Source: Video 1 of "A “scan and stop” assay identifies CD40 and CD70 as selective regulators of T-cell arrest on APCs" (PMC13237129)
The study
The authors use engineered CHO cells as minimal antigen-presenting cells. Mouse T cells are placed on a CHO monolayer and filmed, to test how antigen and individual co-stimulatory molecules affect T-cell movement and contacts.

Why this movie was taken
It is part of the basic description of the assay. Naïve OT-I CD8 T cells, whose receptor recognises an ovalbumin peptide, are labelled with CellTracker Blue (cyan). The magenta CHO cells carry a single-chain MHC-I with a non-cognate peptide (VSV); according to the matching figure legend they are stained with CellTracker Deep Red and mixed with unstained CHO cells, so dark areas may also be covered by cells. T cells settled for about 15 min before imaging. Single panel, two-colour overlay, widefield epifluorescence, 40x air objective, 37°C, one frame per minute, 91 frames; the printed clock runs from 0 to 1 h 30 min. Scale bar 10 µm.

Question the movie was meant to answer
How do the T cells move over 90 min, and what do they do, and for how long, when they meet a magenta cell?

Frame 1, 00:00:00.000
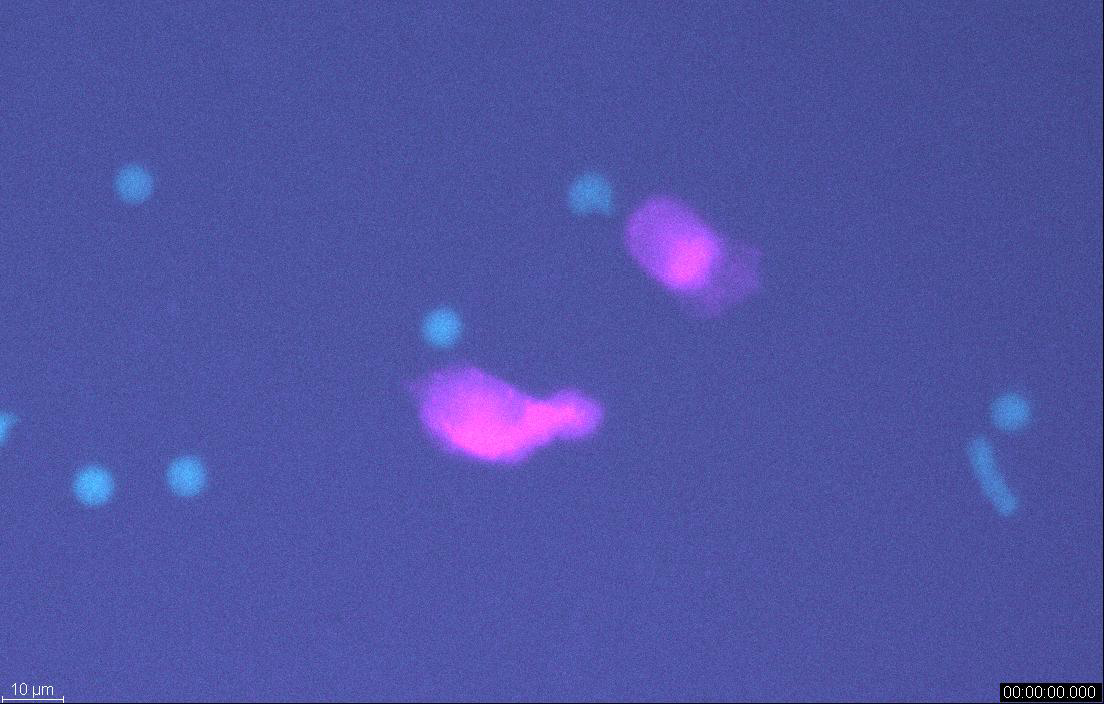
Naïve OT-I CD8 T cells are sitting on a CHO monolayer that presents no antigen they are known to recognise, so this movie probes their baseline search behaviour. Each T cell's receptor is specific for an ovalbumin peptide on MHC-I. Cognate recognition normally drives calcium entry, integrin strengthening and a stop signal, which lets the cell build a stable synapse. The labelled CHO cells carry the VSV peptide instead, so any pause on them would have to come from adhesion, weak self-type interactions or physical obstruction.

Most of the eight T cells in view, one cut by the field edge, are still round and about 6 µm across, as expected for small resting lymphocytes that have recently settled. Two already depart from this: one is stretched into a curved rod about 13 µm long and 3 µm wide, probably polarised for crawling or squeezed along an unstained CHO cell, and another has a notched lower edge, perhaps early protrusion.

The two labelled CHO bodies are much larger, about 20–30 µm long. A T cell lies within roughly 2–3 µm of each, but neither visibly overlaps its neighbour. T cells in the dark areas may be touching unstained CHO cells, so only encounters with labelled cells can be scored, and one frame cannot show who is moving.

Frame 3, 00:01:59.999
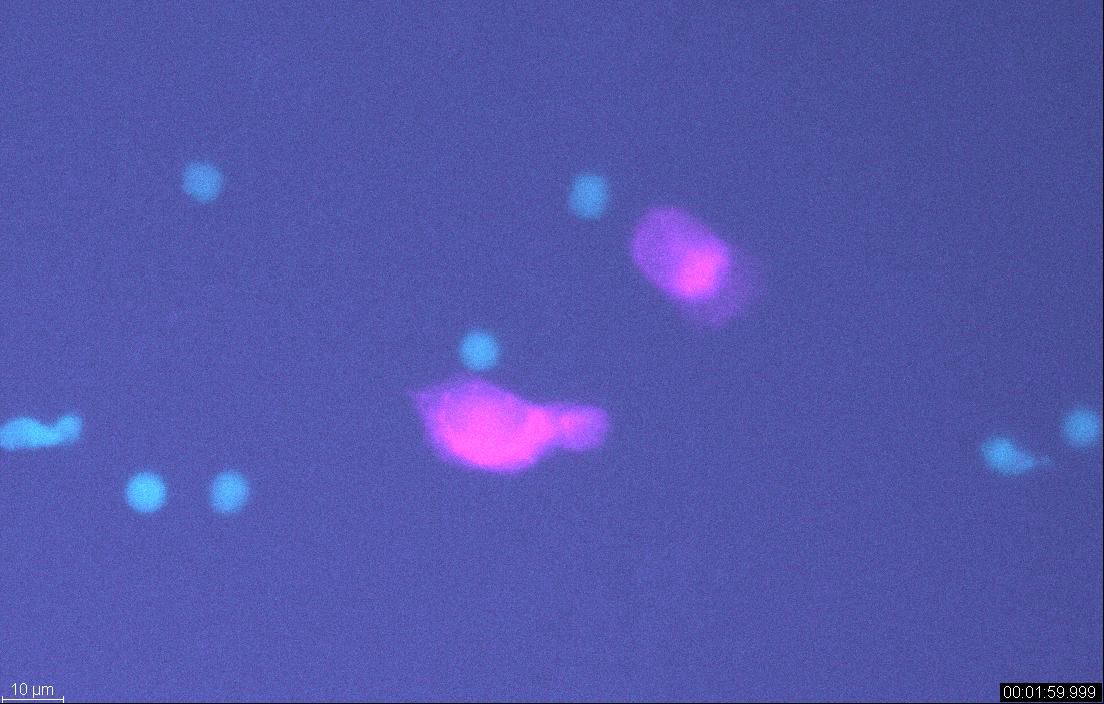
The T cells split into two behaviours. Two are clearly amoeboid. The cell cut off by the field edge has advanced into view, stretching to at least 13 µm with a constricted knob at its front, and the former rod has shortened into a teardrop with a thin tail. Such remodelling within a minute fits actin-driven protrusion at the front and myosin contraction at the rear, favouring active crawling for the rod over passive compression.

Five others stay nearly round yet travel about 7–12 µm, all in roughly the same direction. Since both labelled CHO cells shift only 1–2 µm that way, most of this is not stage movement. These cells are probably loosely attached and carried by medium flow, so their speed should not be read as migration. One has come to within about 1 µm of the elongated CHO cell, but contact is not established.

The once-notched T cell hardly moves, perhaps because it is anchored to an unstained CHO cell, with a gap still separating it from its labelled neighbour.

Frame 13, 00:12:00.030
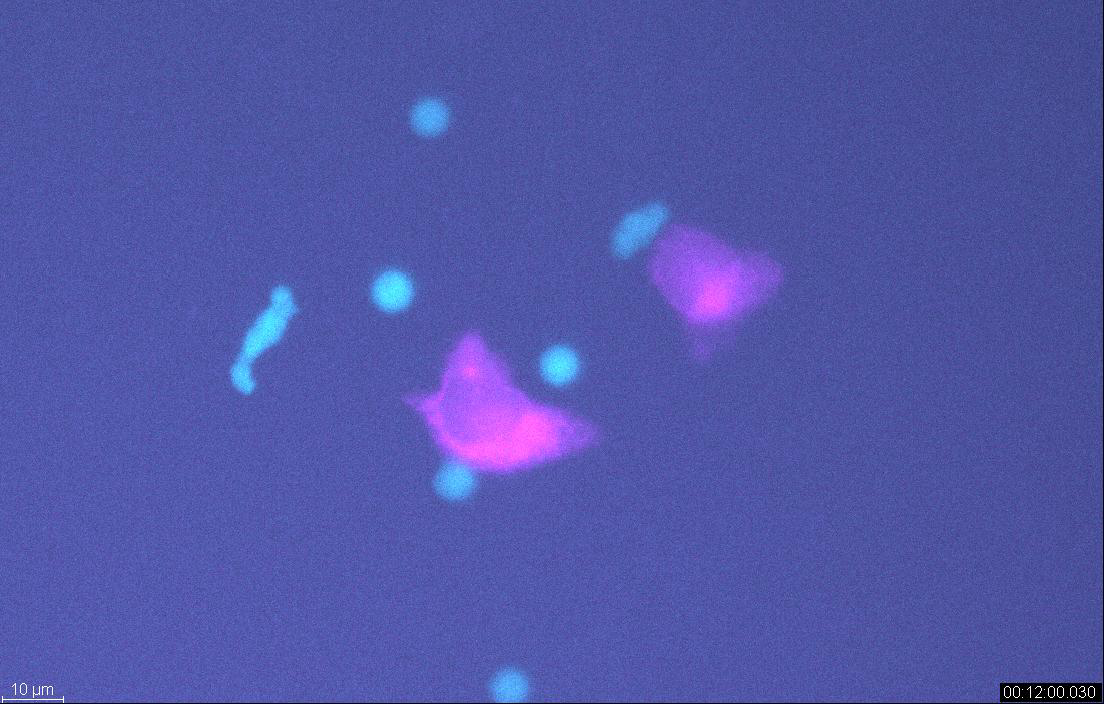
Two naïve OT-I cells now linger at the elongated labelled CHO cell while free T cells keep drifting, but nothing resembles a durable antigen-driven synapse. One round T cell travels about 37 µm, reaches the margin by 7–8 min, slides a few micrometres along it and is still there at 12 min. Its round neighbour hovers within about 1–3 µm of the opposite margin from 2 to 10 min, almost stationary while free T cells cover about 4–5 µm/min on a broadly shared heading. With no cognate peptide, weak integrin adhesion, obstruction or an unstained CHO cell could hold either one. The neighbour then shifts about 9 µm between 10 and 12 min, after the CHO cell extends a broad process beside it, probably actin-driven, which may have nudged it loose.

The once-notched T cell was not anchored as I suggested: it moves away, returns, elongates and by 11–12 min abuts the other labelled CHO cell. The crawling cell repeatedly contracts and stretches, consistent with amoeboid motility. Its nearly 40 µm of travel, however, matches the pace and heading of unpolarised free cells, so drift probably contributes much of it.

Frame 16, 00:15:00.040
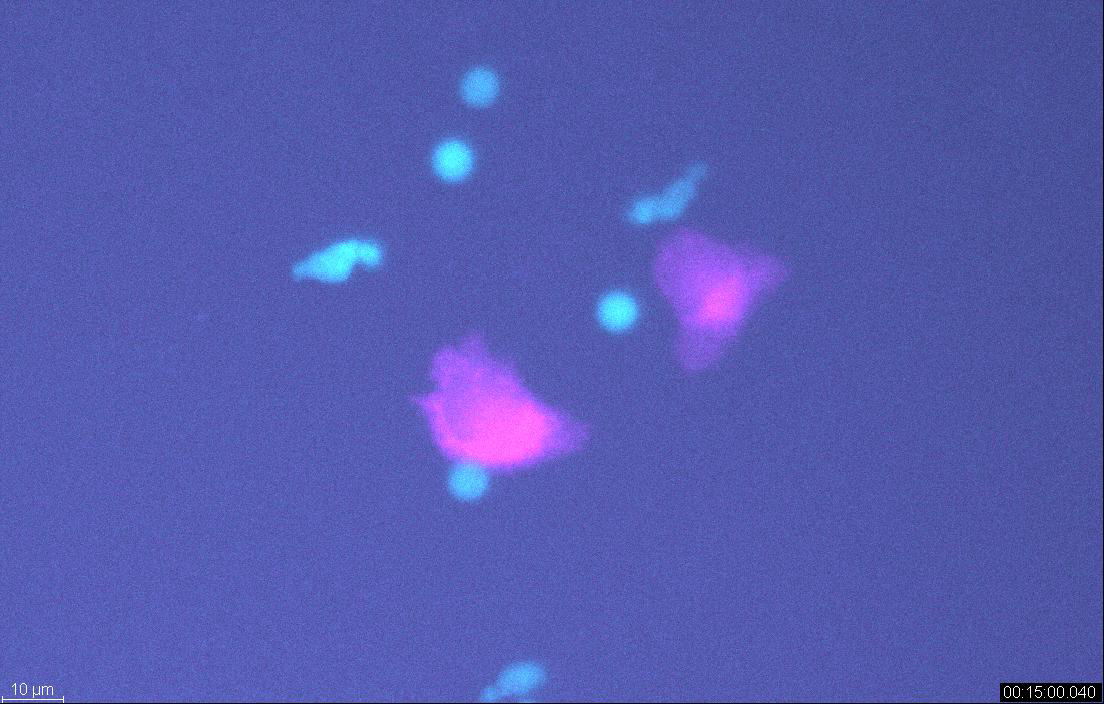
Naïve OT-I cells keep searching, and the contacts with VSV-bearing CHO cells remain brief or passive-looking. The once-notched T cell has pulled about 3 µm clear of its CHO neighbour by 13 min, re-elongates so that its narrow end reaches back to the margin at 14 min, then separates again by 15 min. This touch-and-release fits weak adhesion without a T-cell receptor stop signal, though calcium is not measured here. The round cell beneath the elongated CHO cell has now stayed for about 7–8 min without visibly flattening or spreading, while free cells continue past, so it looks tethered or trapped rather than engaged in a synapse.

The crawler shortens, re-extends and turns, consistent with repeated actin-driven protrusion and rear contraction. It advances about 18 µm, but three round cells travel 10–24 µm on broadly the same heading, so shared flow probably carries all of them. Their unequal distances, and one brief reversal, suggest that they are not equally free to move. The T cell at the field edge also elongates and develops a tail, suggesting new polarisation.

One round cell leaves the elongated CHO cell without visible pushing by its process, weakening my nudging idea.

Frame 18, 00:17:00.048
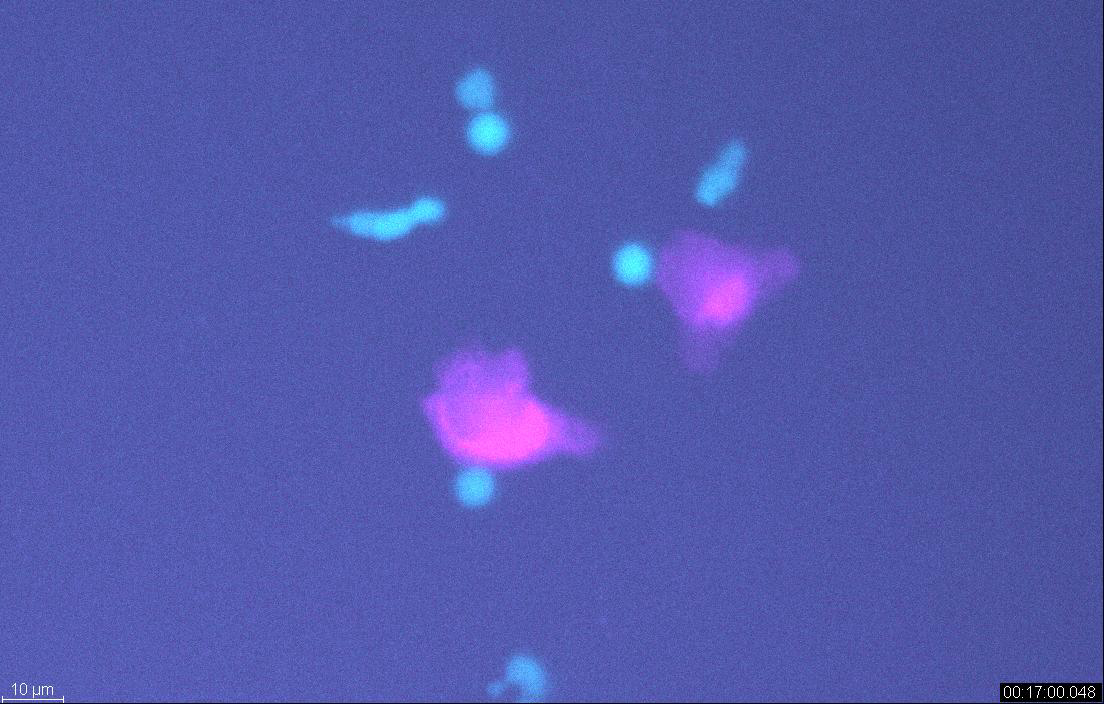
The naïve OT-I cells keep searching, with no sign of a stop signal. The once-notched cell gives up its CHO neighbour: it rounds into a forked shape by 16 min, then re-elongates and ends about 10 µm further on, leaving a gap of roughly 5 µm. The main crawler advances about 10 µm while stretching from 15 to 18 µm. Its shape fits amoeboid crawling, but a pace near 5 µm/min is only slightly above that of the free round cells on the same heading, so the distance alone does not show self-propulsion.

A round cell reaches the flank of that same CHO cell by 16–17 min, but shifts about 5 µm along its side without flattening, so this is a brush or very early contact. Another round cell travels about 7 µm to touch a nearly stationary T cell, whose outline becomes slightly angular.

The T cell below the elongated CHO cell remains round after about 9–10 min, consistent with passive tethering. That CHO cell reshapes its thin upper margin into two lobes, probably by its own actin-driven ruffling.

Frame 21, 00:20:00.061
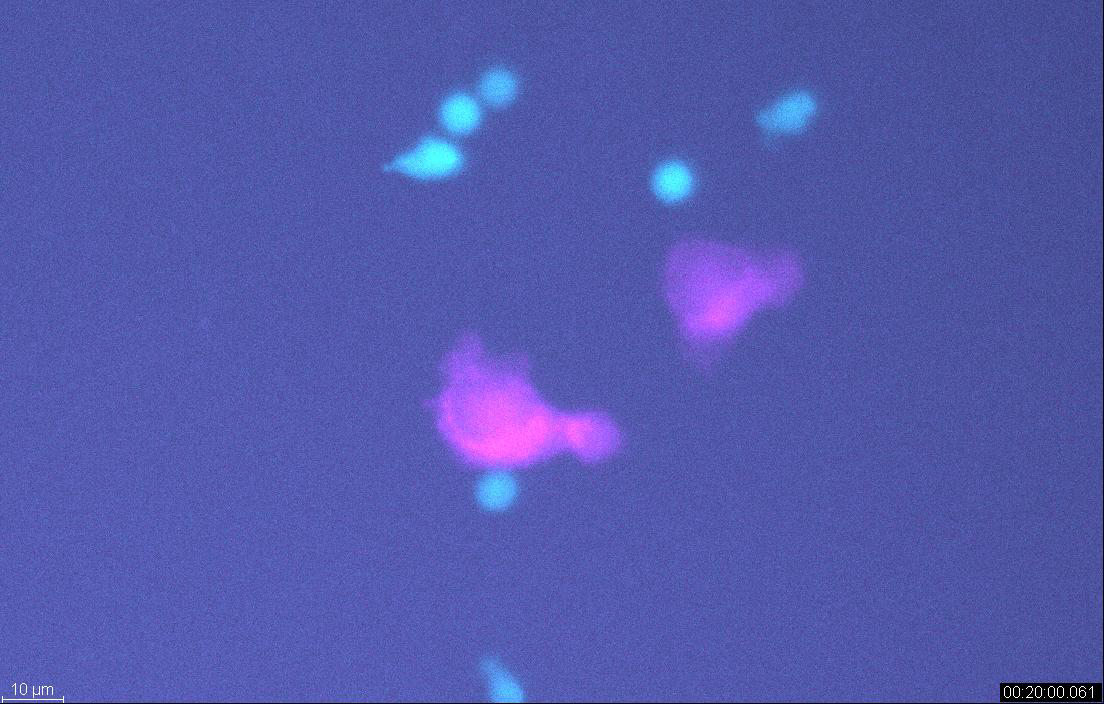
The naïve OT-I cells still obey no stop signal: the round cell that had reached the smaller labelled CHO cell slides to its upper corner at 18 min and is about 5 µm clear by 19 min. That contact of roughly 2–3 min, without flattening, fits weak adhesion with no cognate recognition. The once-notched cell moves about 14 µm farther away, bending, rounding and re-elongating.

The main crawler turns. Its front knob bends toward the paired T cells at 18 min and extends on a narrow neck almost to the nearer one by 19 min. The body then follows, shortening the cell from 18 to 13 µm with a thin tail, as expected of front protrusion followed by myosin-driven contraction.

The paired T cells shift a few micrometres in roughly opposite directions while staying close, which shared flow alone cannot explain. The T cell beneath the elongated CHO cell slips about 4 µm along the margin but remains round after about 12–13 min, so it looks loosely held. Its CHO partner swells one process into a necked lobe, probably its own protrusive activity.

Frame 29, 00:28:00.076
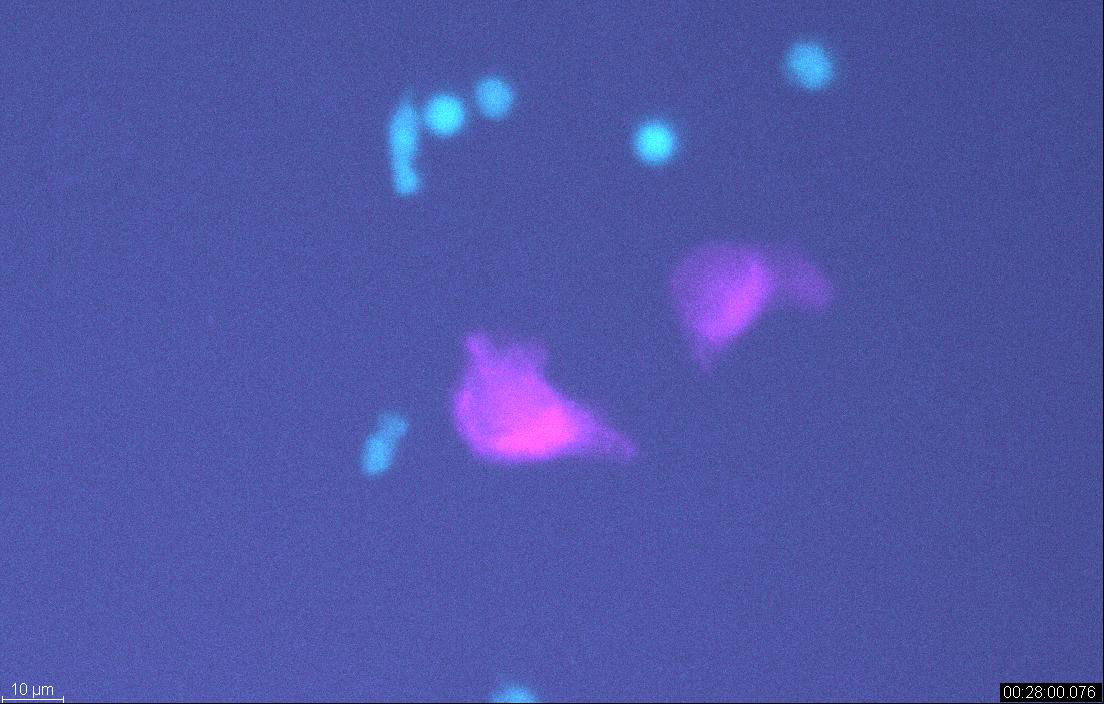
The longest contact with a labelled CHO cell ends without a stop signal. The T cell beneath the elongated CHO cell still touches it at 21–22 min but is about 2–3 µm clear by 23 min, so it stayed roughly 14–15 min. It remains nearly round while leaving, then by 28 min is a constricted rod about 10 µm long. This supports loose adhesion; the cell was evidently capable of polarising, though drift may have helped to detach it.

The main crawler swaps its axis: a knob emerges opposite the paired T cells by 21 min and extends by 23 min as the old tail fades, probably a new actin-driven protrusion. It restretches to about 16 µm but shifts only about 4 µm overall, lingering beside its neighbour, so shape change need not mean travel.

The once-notched cell does the reverse, stretching to about 16 µm at 21 min and rounding by 27–28 min, so polarity is transient in these naïve cells. The lone round T cell near the smaller CHO cell dwells, then moves about 9 µm farther away between 25 and 27 min.

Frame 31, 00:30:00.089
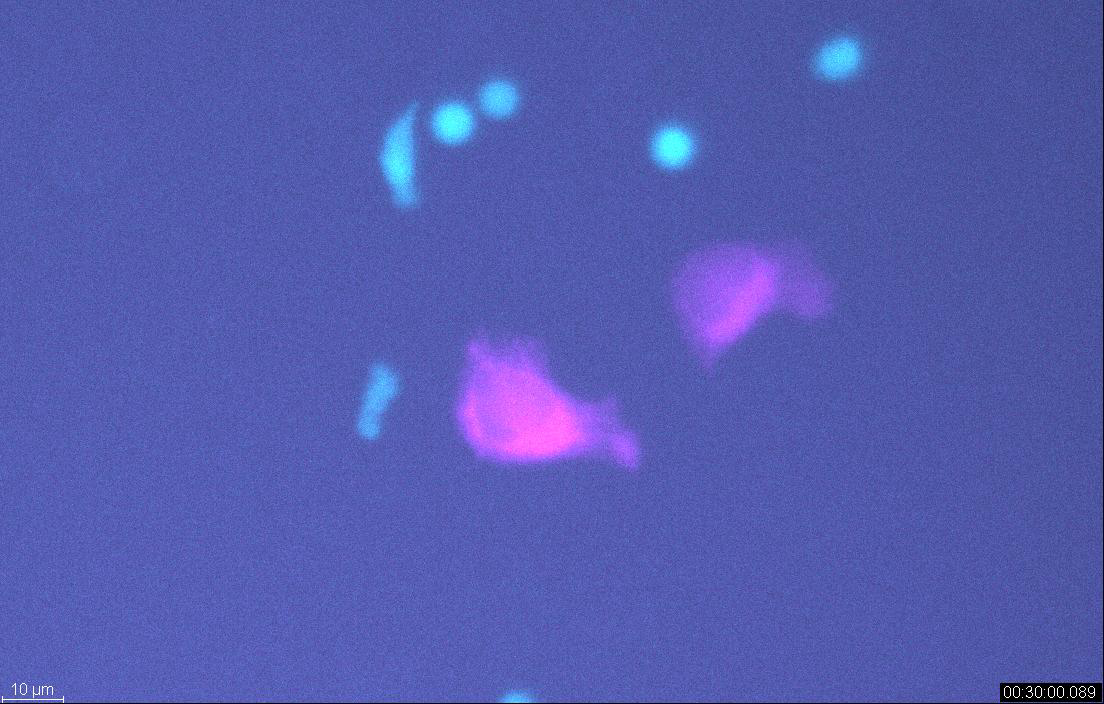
Cytoskeletal remodelling continues in two naïve OT-I cells, but only one turns it into clear travel. The T cell released from the elongated CHO cell shifts about 7 µm in the first minute, contracting into a compact body with a thin trailing tail. By 30 min its body has barely moved on, yet it has re-extended into a constricted rod about 12 µm long. This burst and pause fits amoeboid crawling, with front protrusion and rear contraction out of step. It passes about 8–10 µm from its former CHO partner without returning, so there is no sign that the earlier contact left lasting attraction.

The main crawler bends into an S, then a crescent tapering toward the paired T cells, yet advances only about 2 µm, perhaps held by local adhesion. The unpolarised cells shift about 1–5 µm, partly drift. No new contact with a labelled CHO cell forms; the elongated one forks its tapered process, showing that CHO shape changes occur without a T cell attached there.

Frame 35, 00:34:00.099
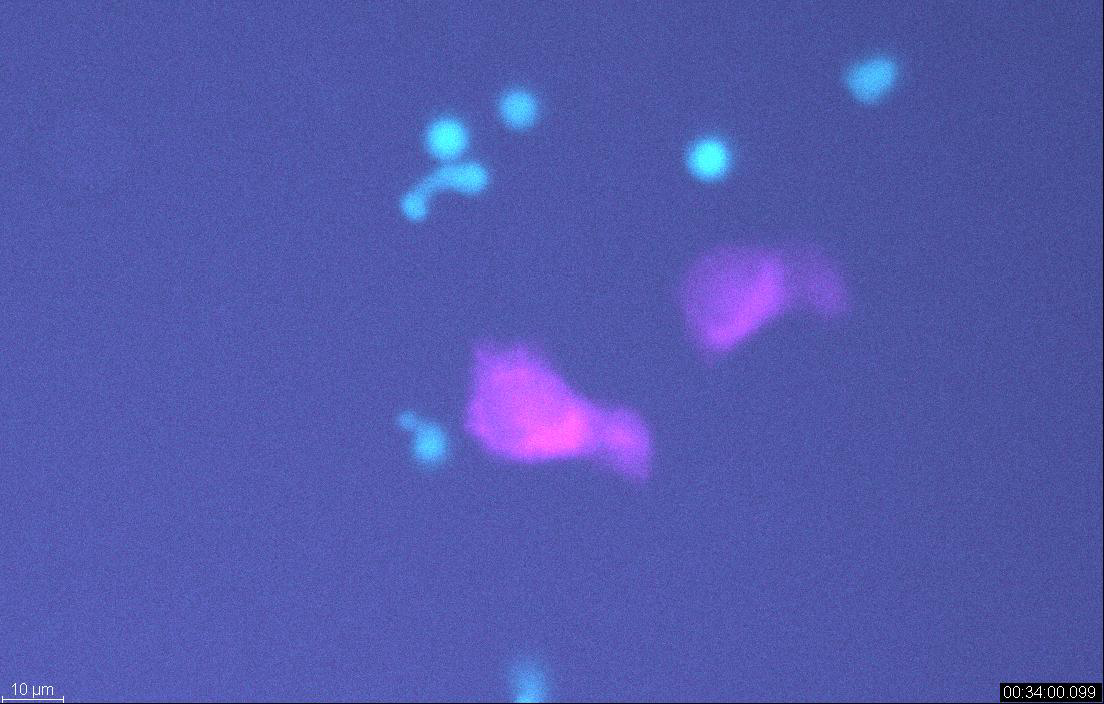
Both actively reshaping naïve OT-I cells turn over this interval. The main crawler, nearly stalled before, compacts into a teardrop, folds into a V and then pushes its broad end beneath the brighter cell of the round pair. By 34 min it is a bent, two-knobbed cell about 15 µm long and roughly 9 µm on, touching or nearly touching that cell. Its tail extension fades as a knob appears on another side, probably new protrusion plus rear contraction, though a swinging tail is possible.

The T cell released earlier now turns back: it stretches to about 13 µm toward its former CHO partner, becomes three-pronged, then rounds up with a small trailing knob. It closes the gap from about 9–10 to 2–3 µm without visible contact, so chance turning, helped by drift, explains this as well as attraction.

The two unpaired T cells above shift about 5–6 µm together in the last minute, consistent with flow. The elongated CHO cell broadens its forked process into a lobe.

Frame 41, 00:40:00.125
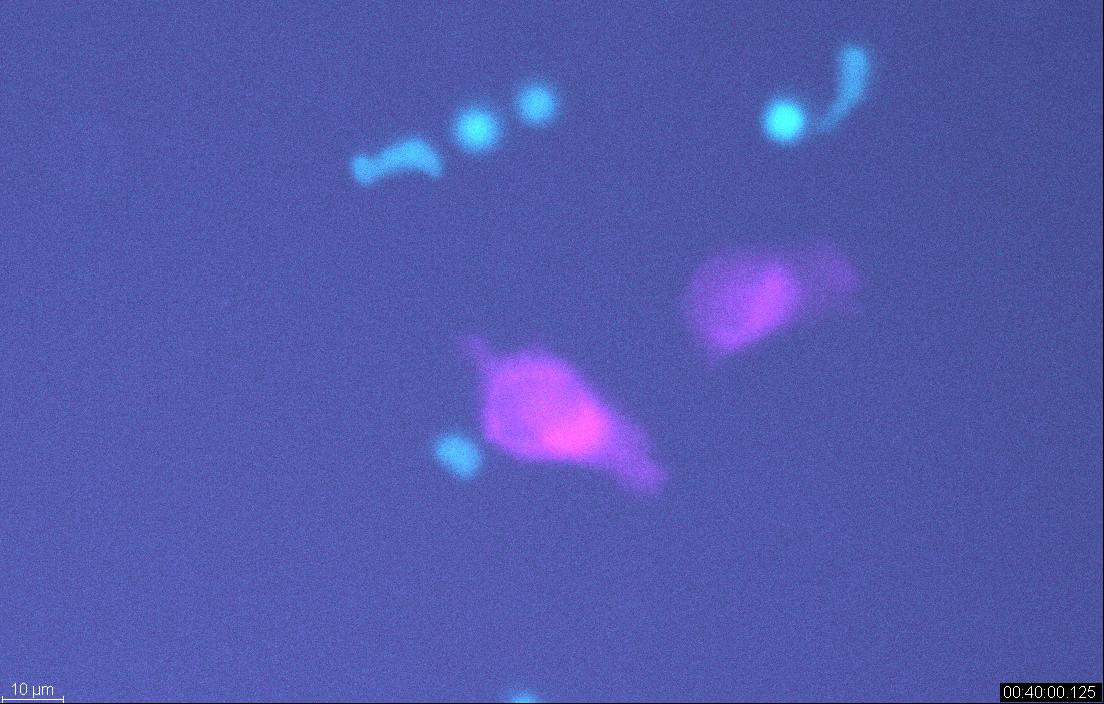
The OT-I cell that had turned back meets its VSV-bearing CHO partner again, but does not commit. It draws its trailing knob in, abuts the lower margin by about 37 min, then sends a narrow extension along that margin at 39 min. By 40 min it is a compact oval, pulled back about 6 µm and just clear. A return, a probe and a release within roughly 3 min fit weak adhesion with no receptor-driven stop, and are far shorter than its first stay of 14–15 min.

The main crawler separates from the round T cell it had been touching by 36–37 min, shortens, brushes close to it again at 38 min, then re-extends away from it, for a net 9 µm or so. The once-notched T cell, rounded since about 27 min and now near the top edge, abruptly becomes a 15 µm comma between 39 and 40 min, its thin end almost reaching a neighbour. It has evidently regained polarity after a long unpolarised spell. That neighbour stayed round while travelling nearly 20 µm on a curve, which steady uniform drift cannot explain.

